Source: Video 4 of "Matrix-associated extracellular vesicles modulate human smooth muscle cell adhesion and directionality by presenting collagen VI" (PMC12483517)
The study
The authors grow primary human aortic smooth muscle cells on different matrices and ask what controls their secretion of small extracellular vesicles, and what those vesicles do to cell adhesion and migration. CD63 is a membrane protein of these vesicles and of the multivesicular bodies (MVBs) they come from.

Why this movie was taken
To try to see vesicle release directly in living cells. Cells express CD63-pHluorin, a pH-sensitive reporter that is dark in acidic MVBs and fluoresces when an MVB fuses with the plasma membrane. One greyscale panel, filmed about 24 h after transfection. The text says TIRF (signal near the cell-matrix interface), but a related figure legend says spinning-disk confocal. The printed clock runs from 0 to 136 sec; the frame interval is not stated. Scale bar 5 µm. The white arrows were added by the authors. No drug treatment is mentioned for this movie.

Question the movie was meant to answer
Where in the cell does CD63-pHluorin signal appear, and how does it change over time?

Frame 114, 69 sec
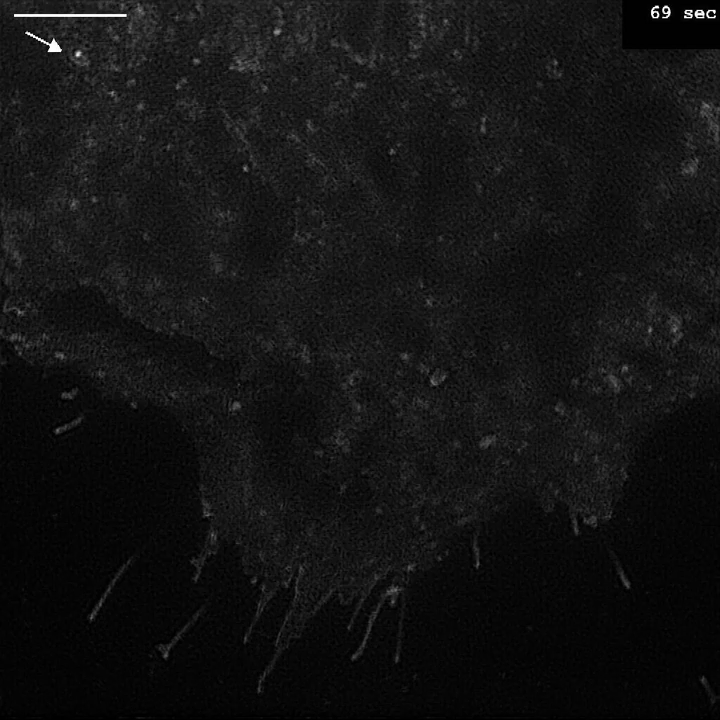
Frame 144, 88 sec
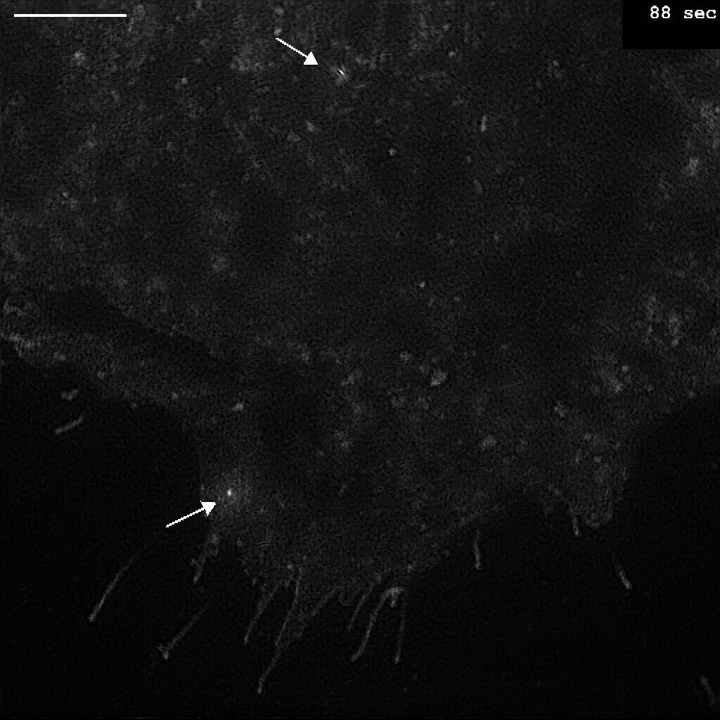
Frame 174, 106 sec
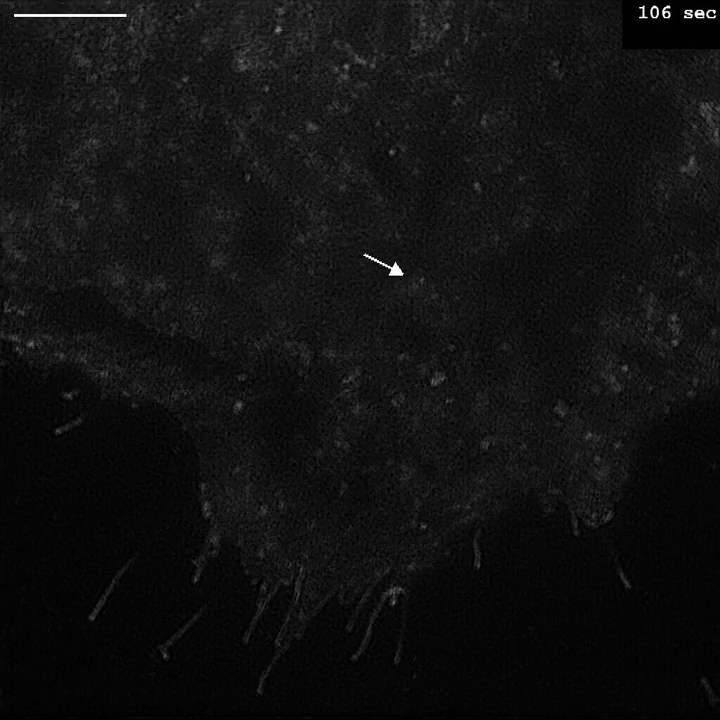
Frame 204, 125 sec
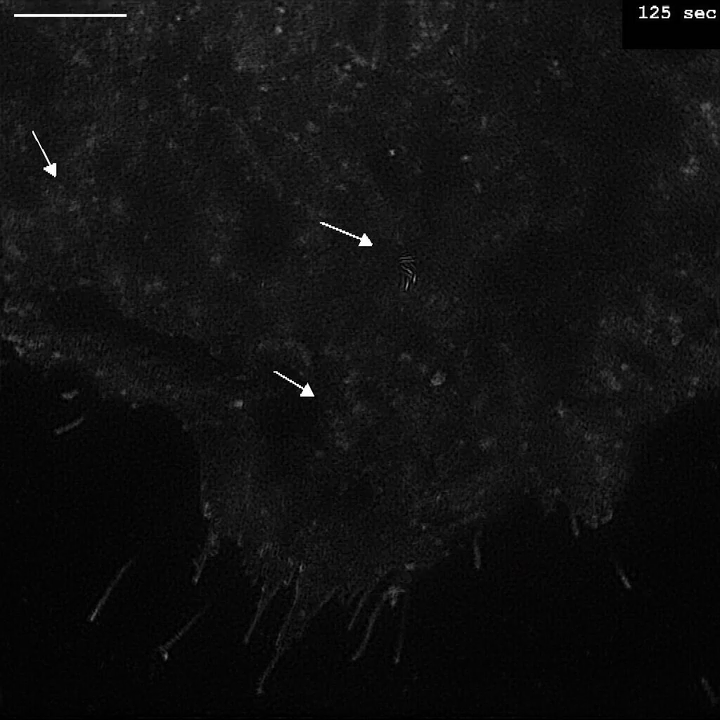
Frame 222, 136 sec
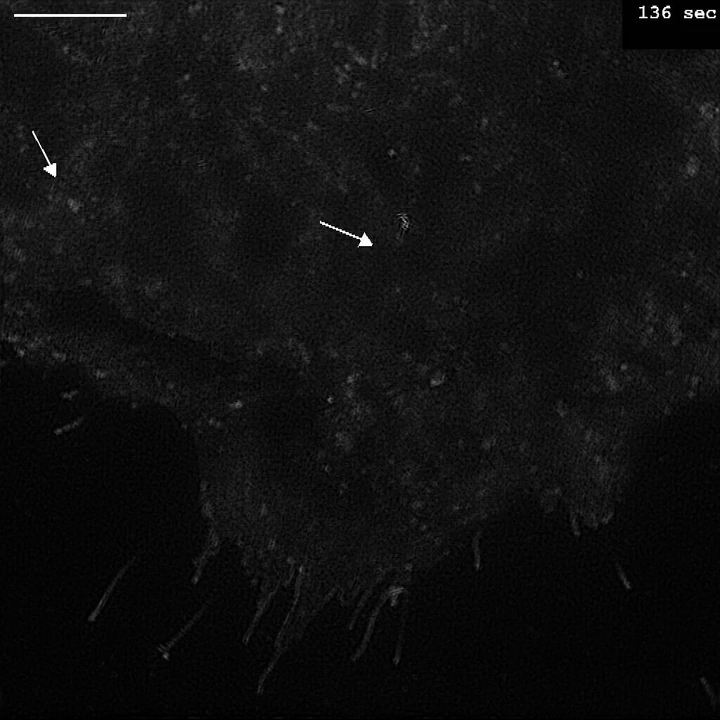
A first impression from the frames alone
Near-edge flash separates into a fast-clearing haze and a longer-lived punctum. Seen: no distinct spot at 83 sec. By 88 sec there is a sharp CD63-pHluorin punctum inside a haze about 3 µm wide. The haze is much weaker by 92 sec, and a dimmer punctum persists to about 97 sec before nearly vanishing. Known: pHluorin brightens when an acidic lumen is neutralised, and membrane proteins can diffuse away after fusion. Inference: this is the best MVB fusion candidate in the movie, with CD63 from the limiting membrane spreading while CD63 on vesicles stays at the opening. It would also be release very near the matrix-facing margin, where vesicles could reach the path of cell movement. Blur from a bright source could create part of the haze.

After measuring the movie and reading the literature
One CD63 flash mostly spreads, leaving a dot
In one film of one human muscle cell, a sudden flash of the vesicle marker CD63 about 1.3 µm behind the cell edge splits in two: most of the light spreads outwards as if diffusing in the membrane, while a tiny bright dot stays for about ten seconds and then disappears.

What cannot be said comes first. No test here shows that the flash is open to the medium, that the haze is limiting membrane, or that vesicles were released. Those need an acid wash, two colours and faster imaging.

What is seen is solid for one event. The film holds 60 distinct images, about 2.3 s apart. About 1.3 µm behind the free edge nothing distinct is visible at 83 s; a spot is present at 85 s, peaks at 88 s and is gone by about 104 s. Around it the haze widens: squared width rises from 0.8 to 5.4 µm² between 88 and 97 s. None of 442 random sites gives such a ring signal. The apparent spread is about 0.10 µm²/s (0.07-0.14), and running it backwards gives a start at 85.1 s, close to the first image of the spot. The punctum keeps its place, nearly plateaus from 90 to 97 s, then disappears. Blur would tie the two together.

Several measurements temper this. The haze is not strictly conserved: after allowing for spread, about 25-35% is lost by 95-97 s. In integrated terms the haze outlasts the punctum, contrary to the reader's wording, though earlier local drift makes its tail uncertain. One large static object has a weak surround.

Of seven arrowed flashes measured in this cell, four show a widening haze and three of those keep a spot; one has no haze and two cannot be judged. In the top 88 s flash the widening reverses after 95 s.

The film also looks like reconstructed structured illumination, although the text says TIRF and the legend spinning disk. Its spectrum has three-fold lobes, and five of seven first images carry stripes along those directions, as expected if the flash began during acquisition (principle). The 85 s image should not be used for shape.

Fusion with lateral spread of CD63 is therefore likely here. The punctum may be vesicles or a slowly emptying compartment; receptors without exosomes behave similarly. It holds 4-8% of the added signal here but more in other flashes, so a general warning about burst brightness remains a hypothesis.

The paper marks this flash in Figure 2-figure supplement 1C and calls it burst-like secretion, without two components in the parts read. Two-part pHluorin kinetics and front-edge CD63 deposits are known. What is left as new is one well-measured case for CD63 in a smooth muscle cell.

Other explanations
1. Blur or halo (0.04). Predicts haze proportional to punctum. Against: haze widens while the punctum plateaus; the 67-71 s spot, raw peak 235-252, shows no added ring, although it was partly bright beforehand so only its increase was tested; a static spot (peak 114) has no halo. For: a second, larger static object (peak 92) does have weak surrounding signal, 5.3, 2.7, 2.2 at 0.4-0.7, 0.7-1, 1-1.5 µm.
2. SIM reconstruction artefact (0.05 for the haze; near certain for the 85 s stripes). Against: it widens over later images at 90-92 s with no significant stripes (0.33, 0.24). For: the 88 s image is still anisotropic, 0.48.
3. Released vesicles or cleaved reporter moving in the gap beneath the cell (0.12). Free vesicles should disperse faster (established knowledge), but confinement could slow them. The 25-35% loss would fit some escape. Not excluded.
4. The punctum is CD63 in a slowly emptying or briefly open compartment (about 0.4 of punctum readings); known for receptors without exosomes. Not excluded.
5. A neutral bright organelle moving into focus (0.05). Against: no approach seen and it predicts no widening haze; 2.3 s sampling limits the test.
6. Bleaching or drift (0.02). Against: far-cell mean changes slowly. Bleaching could contribute to punctum loss.

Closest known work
NEAREST: PMC5525284 (opened) models pHluorin-cargo fusion with lateral diffusion plus a temporarily static source, for TfR and Langerin: same two-part kinetics, different cargo. 
PMC5839777 (opened): CD63-pHluorin fusion by TIRF, mean signal 106.55 s against 2.12 s for VAMP2; argues bursts are unlikely to be membrane deposition, yet concedes part of the signal is limiting-membrane CD63. Same reporter; here most signal spreads and the punctum lasts about 12 s.
PMC4217495 (opened): transient and persistent (>4 s) receptor exocytosis in neurons without exosomes; the main rival for the punctum.
PMC6080937 (opened): CD63-pHluorin in stimulated MDA-MB-231 cells; MVBs stay fused >10 min.
PMC7190671 (opened): CD63 deposits at the front of migrating HT1080 cells, so near-edge release is known.
PMC11605659 (opened): slow CD63 release and peripheral site counts in beta cells.
PMC4648340 (opened): motion between SIM angles gives local artefacts.
PMC8289845 (opened): CD63/CD9 trafficking; nothing on two-part fusion in passages read.
LEFT AS NEW: only a measured two-part separation for CD63-pHluorin in a smooth muscle cell, and the striped onset in this movie.

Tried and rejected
First edge distance (2.43 µm) used too permissive a mask; corrected to 1.29 µm. Free-offset Gaussian fits were unstable after 97 s; offset then taken from a 4-6 µm ring. First bootstrap printout was cut off and rerun. Automatic event detection returned mostly twinkling spots and arrows, so no event rate is claimed. The 41 s fits turn to negative totals after 44 s and were dropped. Strict conservation of haze signal was dropped after the model-free totals. Edge-biased release was rejected: this is the only one of seven measured flashes described as near-edge, and no statistic was made.

